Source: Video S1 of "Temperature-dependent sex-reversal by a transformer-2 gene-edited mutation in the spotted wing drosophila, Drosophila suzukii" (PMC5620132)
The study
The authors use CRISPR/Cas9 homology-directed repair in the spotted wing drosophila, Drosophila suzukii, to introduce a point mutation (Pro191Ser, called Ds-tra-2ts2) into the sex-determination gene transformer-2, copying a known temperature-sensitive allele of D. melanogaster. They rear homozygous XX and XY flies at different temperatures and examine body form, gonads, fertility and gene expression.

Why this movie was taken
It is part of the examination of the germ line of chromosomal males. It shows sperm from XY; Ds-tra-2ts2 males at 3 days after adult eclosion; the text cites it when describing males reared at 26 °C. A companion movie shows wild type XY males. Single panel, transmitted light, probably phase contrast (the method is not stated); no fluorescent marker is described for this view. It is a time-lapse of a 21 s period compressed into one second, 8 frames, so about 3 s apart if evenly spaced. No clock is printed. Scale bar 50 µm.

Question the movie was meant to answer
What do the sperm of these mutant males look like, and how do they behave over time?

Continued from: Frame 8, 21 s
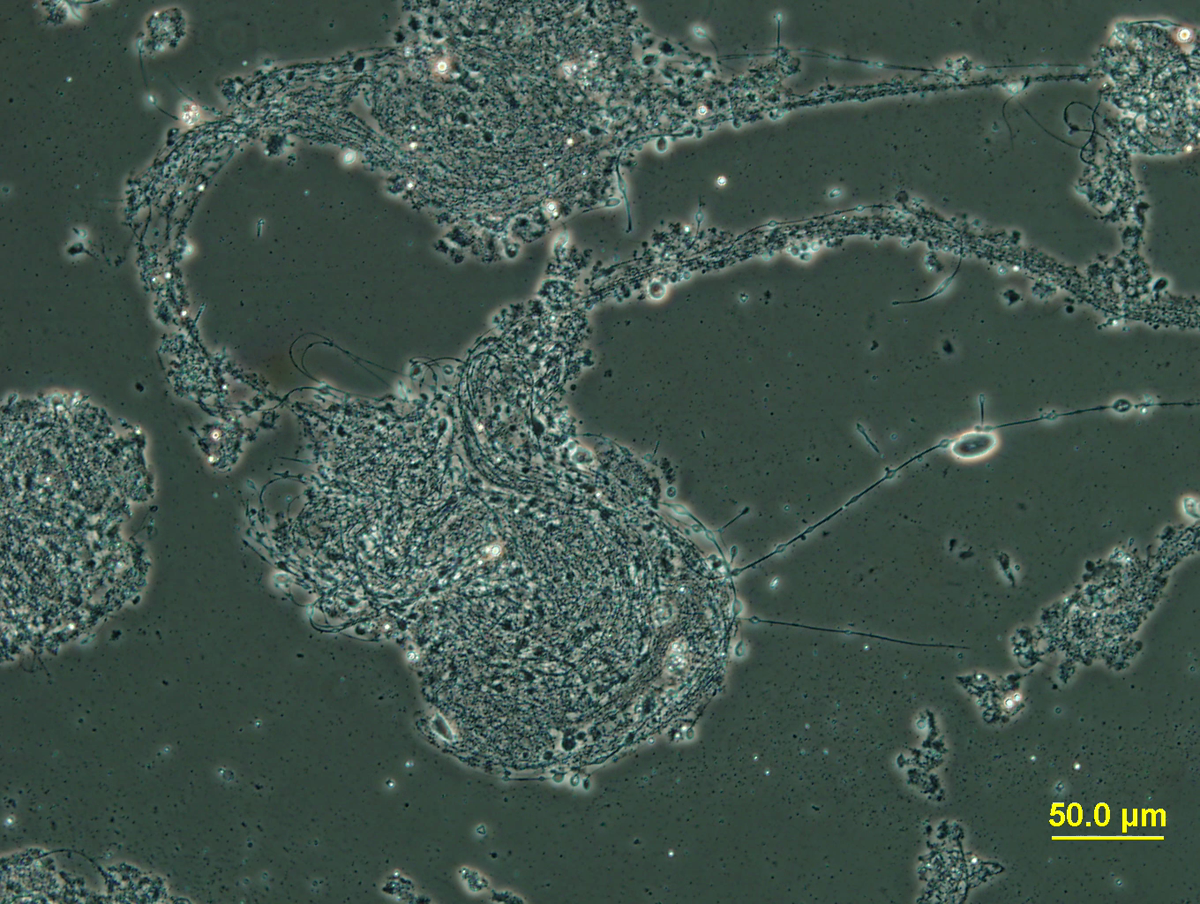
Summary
In *Drosophila*, germ cells build very long sperm tails in cysts, individualize them, and send mature sperm to the seminal vesicle. Motile sperm then use dynein to slide axonemal microtubules and bend the tail. At 0 s, these XY mutant germ cells had already made long filaments, packed into parallel bundles and dense coils, so elongation had progressed far. From 0 to 21 s, no tail visibly bent: hairpins beside the large coil, hooked tails on its flank and slender tails on its far side kept their shapes, and the bundles neither unwound nor carried waves. The dense masses only crept outward evenly, typically by 0.1–0.2 µm in the larger ones, which is probably passive swelling or flattening. Loose particles drifted throughout, some by 25–50 µm in 3 s, so the fluid was mobile while the sperm were still. The system therefore shows extensive tail formation without visible propulsion. Inactive or malformed axonemes, missing ATP, incomplete maturation, adhesion to the glass and death after dissection remain possible causes. Tail length alone does not prove that a normal axoneme is present.

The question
The sperm of this male are long, thread-like and mostly gathered in bundles and coils, with few tails free, and they are immotile at this sampling. The movie answers the descriptive question clearly for this preparation: the frames at 0, 6, 12, 15 and 21 s show the same exposed tails in the same curves, while small particles move between frames. In the companion movie, wild type sperm of the same adult age lie largely loose and glide through changing loops in every interval, so the sampling can reveal motility and 3 days is old enough for it. A brief twitch between frames could still be missed. The comparison makes a mutant defect the likelier reading, but the cause is answered only partly: one preparation of each genotype cannot exclude handling damage here, and the movies do not separate a developmental failure from an inactive motor. They show neither fertility nor temperature dependence, and head structure is not resolved.

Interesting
First, bead-like swellings and a large oval body sit along one slender strand on the coil's far side. They could be cytoplasm left by failed individualization, or attached cells or debris. Confidence is low to moderate; membrane and actin staining, with electron microscopy of cysts, would test this.

Second, several straight rods, roughly 10–17 µm long and some with a swollen end, lie beside or touch the tails, and most stay in place. *D. melanogaster* sperm heads are needle-shaped and about as long as the shorter rods, so some might be detached heads, but broken tails or bacteria are equally possible. Confidence is low; a DNA stain and a protamine label would distinguish them.

Third, exposed tails keep bent shapes despite the moving fluid. This could reflect rigor-like locking of dynein, passive stiffness or adhesion. Confidence in the stillness is high, but in rigor low. Gentle flow on non-stick glass, viability staining, and ATP added to demembranated sperm would help separate these causes.

